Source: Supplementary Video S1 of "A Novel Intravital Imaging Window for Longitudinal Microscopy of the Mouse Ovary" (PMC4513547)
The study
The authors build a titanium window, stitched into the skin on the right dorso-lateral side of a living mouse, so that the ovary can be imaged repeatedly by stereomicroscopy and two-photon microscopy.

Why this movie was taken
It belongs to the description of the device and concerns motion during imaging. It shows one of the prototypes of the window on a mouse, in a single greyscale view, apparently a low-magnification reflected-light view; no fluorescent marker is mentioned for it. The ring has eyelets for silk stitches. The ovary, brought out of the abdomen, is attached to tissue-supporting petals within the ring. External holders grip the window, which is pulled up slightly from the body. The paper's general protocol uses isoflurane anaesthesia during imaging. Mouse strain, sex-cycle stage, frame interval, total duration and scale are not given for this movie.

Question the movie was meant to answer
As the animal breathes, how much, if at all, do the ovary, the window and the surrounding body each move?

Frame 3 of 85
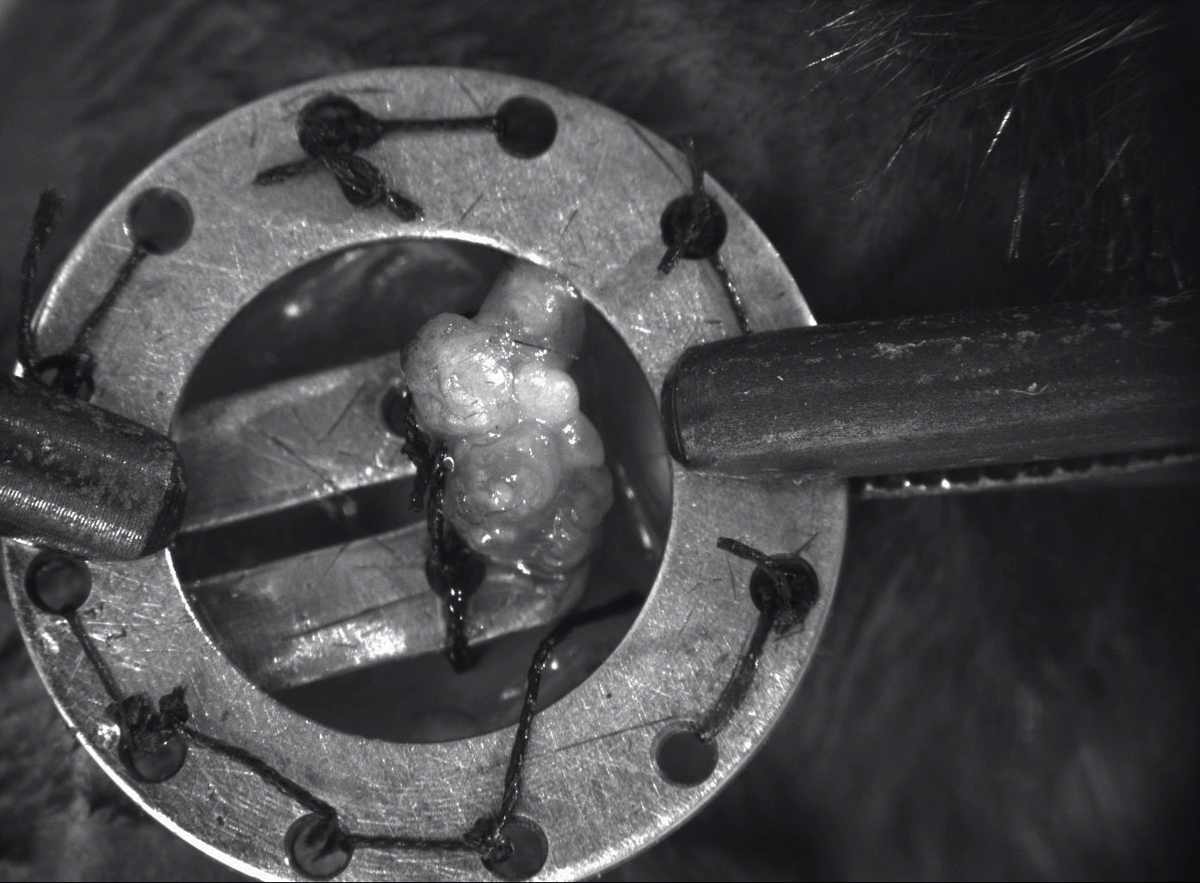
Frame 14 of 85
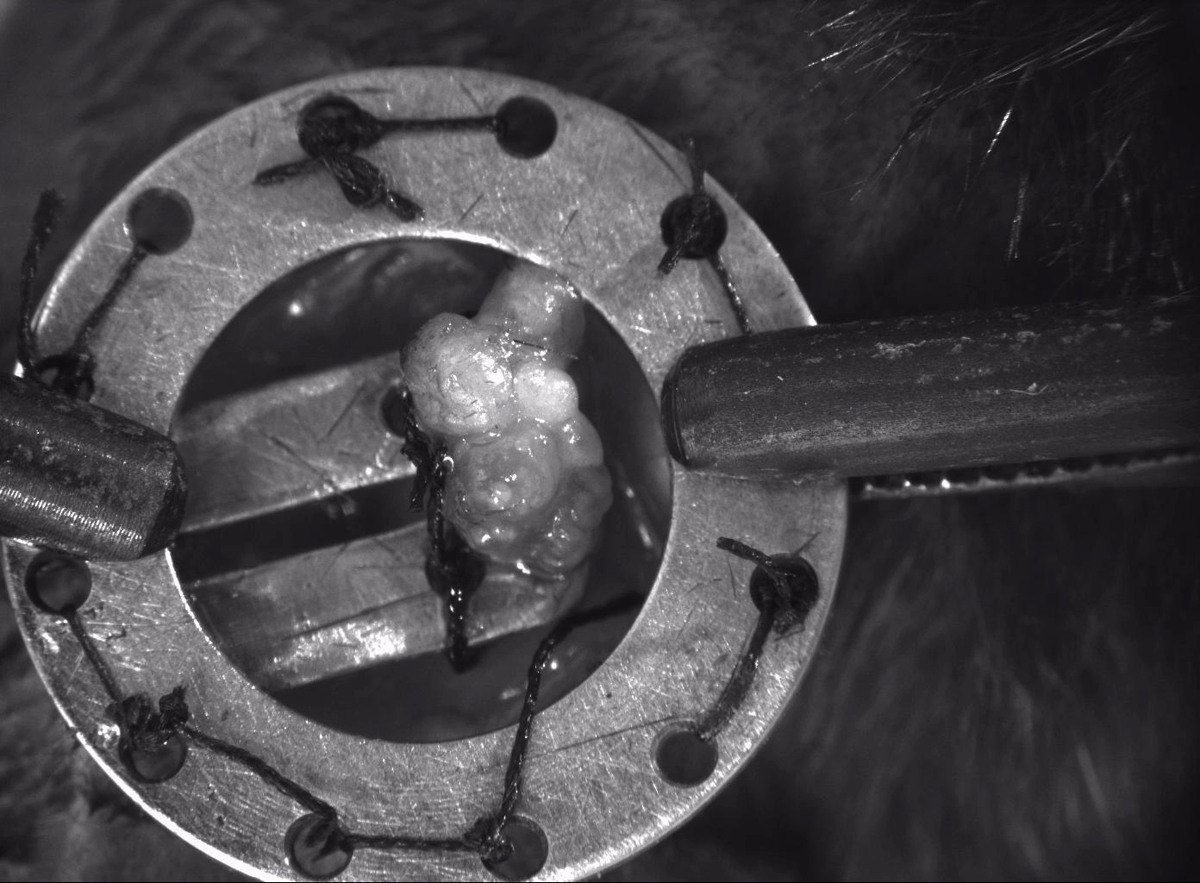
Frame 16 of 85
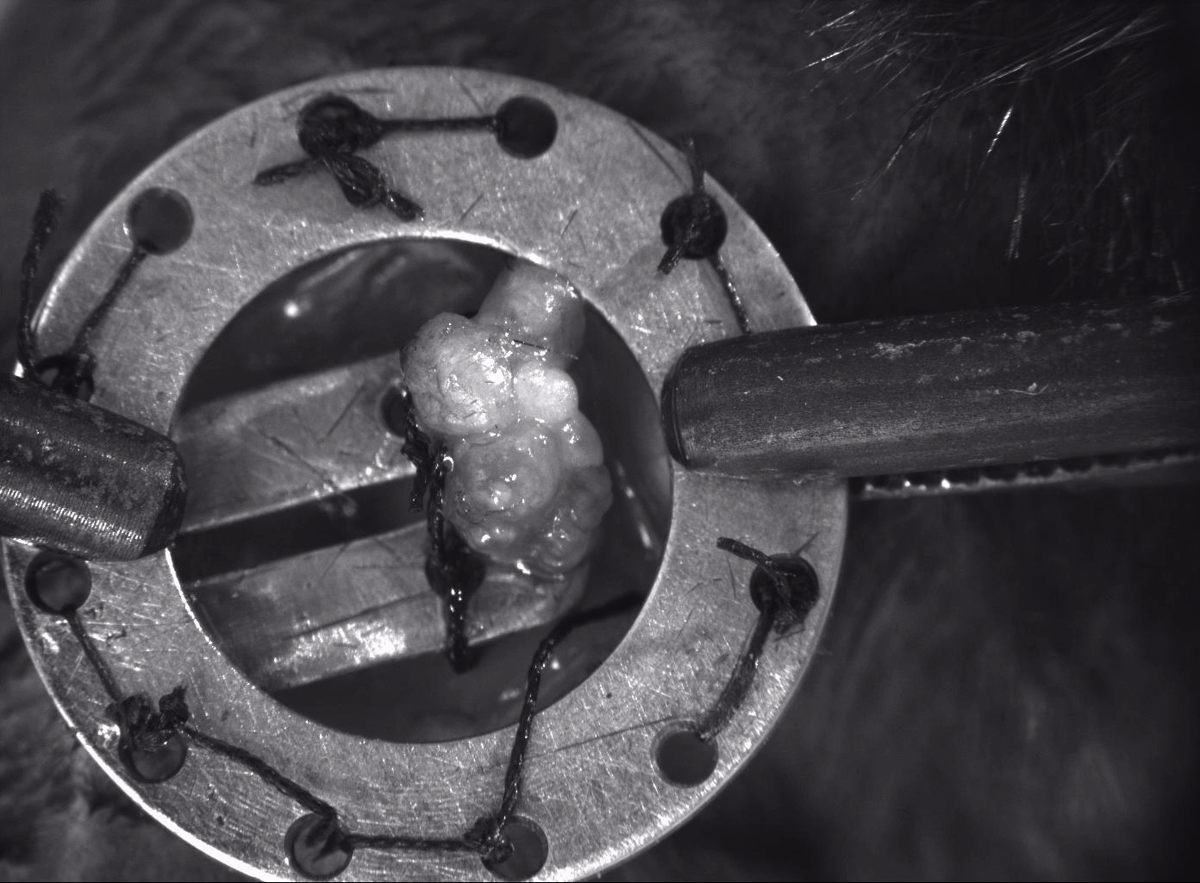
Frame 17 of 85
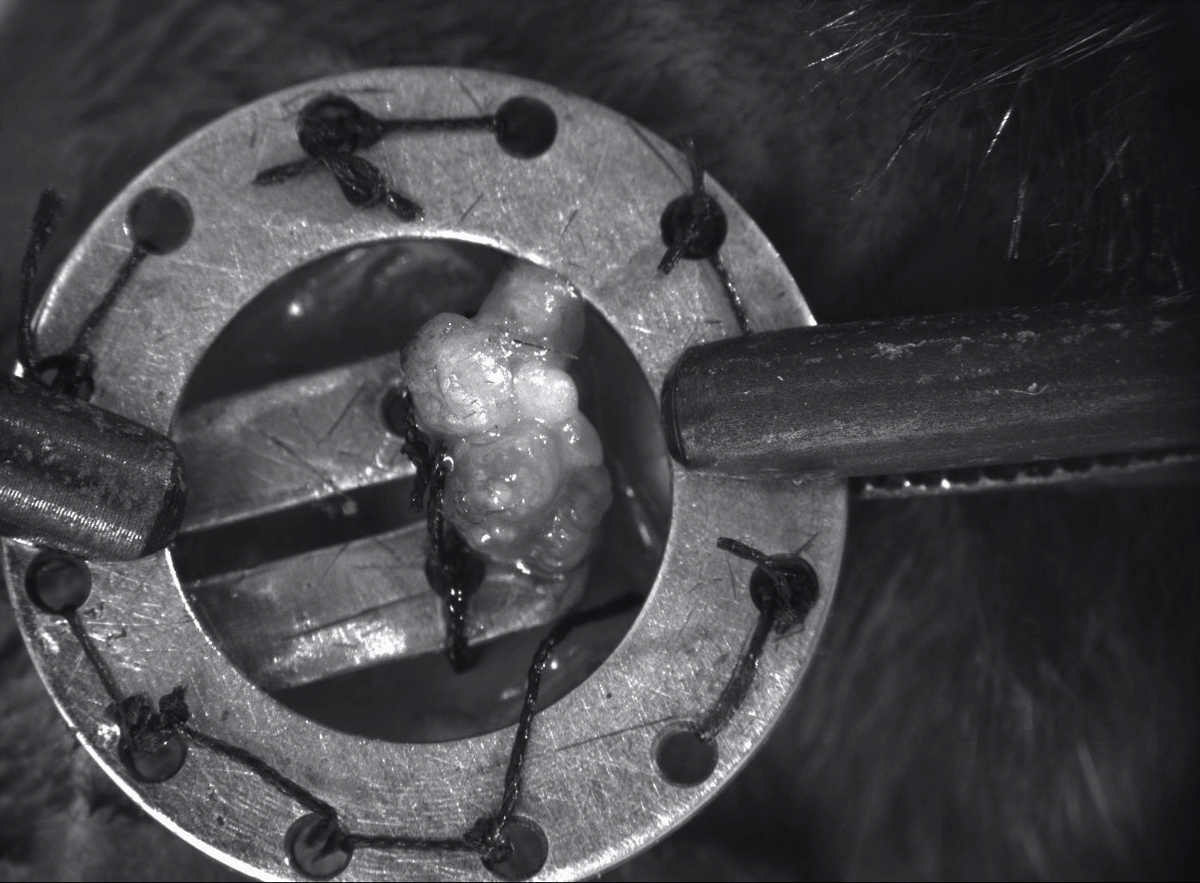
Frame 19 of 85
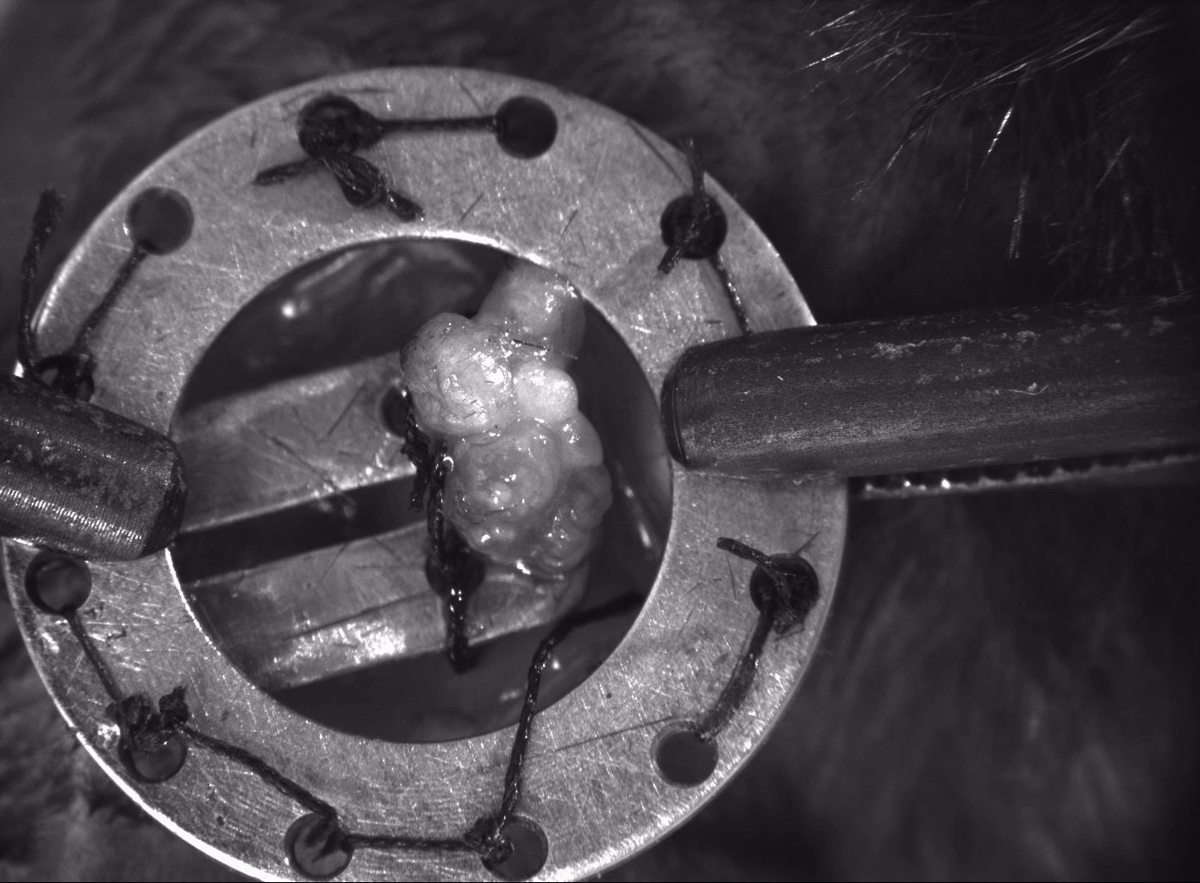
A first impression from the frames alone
The mounted ovary makes a slow, reversible movement that ignores breathing and begins to repeat. Seen: the lobes creep toward the suture from about frame 3 to 40, hold, and return near their starting place by about frame 66. They then creep inward again until the end, when the outer edge lies about half a percent of the ovarian width inside its start. The ring stays fixed and the flank swings every two or three frames throughout. Known: the ovary, its ligaments and the oviduct contain smooth muscle. Inference: spontaneous muscle tone in the living, mounted ovary would explain recovery and a second onset better than drying or slippage. Vasomotion, gut movement pulling through the pedicle, or a pulse aliased by slow sampling remain possible. Only one full cycle is seen, so periodicity is not established.

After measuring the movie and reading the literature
A mounted mouse ovary slowly shifts and returns
In one video meant to show that breathing no longer shakes a mouse ovary held in a window, the tissue creeps about two pixels towards its stitch, springs back and starts to move again, most likely because muscle in the attached oviduct, uterine horn or ovary contracts, though the cause was not tested.

The decisive tests of cause could not be run: there is no relaxant, dead-tissue control, ECG or true frame time, and this is one animal with one full cycle. What follows is a confirmed movement with an inferred cause.

The movie was made to show that a lifted, clamped window spares the ovary from breathing. That nearly holds. The flank moves by several pixels, while the lobes follow it at about 0.3-1.5%, though closely enough to correlate at up to 0.94.

A larger, slower movement remains in 6 of 6 lobe regions and 0 of 4 ring and holder regions. The lobes creep toward the suture, peak at 1.2-2.2 pixels between frames 43 and 54, and return within 0.2 pixel by frame 66. Ring and holder stay within 0.03 pixel. An imposed shift was recovered, brightness and sharpness are steady, and selecting frames by flank position leaves the cycle intact. The first reader saw it correctly.

In the first cycle the cluster deforms: it shortens by up to 0.46% in x and returns by another path, about 2.5-3 times faster. The second move, seen in 5 of 6 regions in x, shows almost no shortening and is mostly shift and rotation. It should not be called a second contraction.

Several measurements weaken a purely local source. The upper suture moves 0.74 pixel with the lobes; a highlight beside the cluster shares the slow course (r 0.86), body hair partly does (r 0.60), and the petals carry a trace. A pull from the body side therefore stays possible, although upper-left cavity tissue does not follow (r -0.19).

I still favour smooth muscle in the mounted tissue. The general protocol places fat pad, oviduct and part of the uterine horn on the petals, and loops at lower right resemble oviduct (my reading). Video S5 shows slow reversible excursions that the authors credit to oviduct contraction. In the nearest paper, oviduct contractions come every 10-20 s under isoflurane; breaths used as a clock give 13-80 s here. Ovarian muscle is a lesser alternative: mouse ovaries contract to endothelin-2, and spontaneous contraction of isolated ovaries is cited there.

The parts of the paper I read do not describe this cycle; supplement s7 was not opened. This is an unreported instance of a known kind of motion. Its use is practical: in this prototype without coverslip, the tissue's slow motion exceeds residual breathing about 4- to 25-fold by region and axis. Nicardipine, with oviduct and horn detached in turn, would decide the source.

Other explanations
- Gut, bladder or other body-side pull through the pedicle: about 13%. For: highlight beside the cluster (r 0.86) and body hair (r 0.60) share part of the slow course. Against: upper-left cavity tissue does not (r -0.19 in x; flank r 0.24), and the return is quick and local deformation is present.
- Vasomotion or blood-pressure wave: about 6%. For: projected area falls 0.3%. Against: mainly directed motion. Not tested.
- Heartbeat aliased by sampling: about 4%. It needs a heart rate within about 1.5% of a multiple of the frame rate and a pulse of about 2 px. Cannot be tested without frame times and ECG.
- Breathing aliased or slowly changing: about 2%. Gating leaves the cycle.
- Drying, glue creep or slipping thread: about 2%. Suture movement (0.74 px) keeps it open; return within 0.2 px argues against.
- Camera, stage, focus, lighting, compression: about 1%. Ring and holder fixed to 0.03 px. The ring top does carry a tiny breath-locked signal (0.016 px SD).

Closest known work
- PMC13128679 (opened in passages), the nearest: ovary and oviduct exposed and glued in isoflurane-anaesthetised mice; oocyte complexes oscillate at 10-20 s with oviduct contractions, stopped by nicardipine. Same: similar preparation and compatible inferred time range. Differs: superovulated mice and motion of oviduct contents. Left as new: a whole-cluster displacement on a window, in one animal, with unknown source.
- PMC4513547 (source, opened): reports oviduct contraction in the same system (S5); S1 itself is presented as isolated from breathing.
- PMC5429765 (opened in passages): mouse ovary contracts to endothelin-2 in a tension test; its references list spontaneous contraction of human and cat ovary in vitro and spontaneous motility of isolated rat ovaries (originals not opened). Differs: isolated tissue.
- PMC3999112 (opened in passages): theca-interstitial smooth muscle and contraction at ovulation; no motion imaging.
- PMC11567896 (abstract opening only): smooth-muscle-driven contraction phase of isolated ovulating follicles.
- PMC6037484 (abstract opening only): peristaltic motion and its correction in intravital imaging.

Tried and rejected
- First tracker had a sign error and diverged; discarded, rewritten and checked with an imposed shift.
- Repeated or spliced frames: none found.
- Travelling wave and local contracting segment: not established.
- Fixed-suture anchor: rejected, the upper suture moves 0.74 px.
- A clean second contraction: not supported; a second move is seen in 5 of 6 regions in x, without clear shortening.
- S5 region names were provisional; several I first called ovary are probably oviduct loops, so S5 does not show independent ovary motion.
- Frame times: only PNG frames available.
- Searches on ligament movement, ovarian motility and oviduct pacemakers gave nothing closer.
- An earlier draft said slow motion exceeds breathing by more than tenfold everywhere; by SD it ranges from about 4-fold (lowest lobe, y) to about 25-fold (upper left lobe, x).

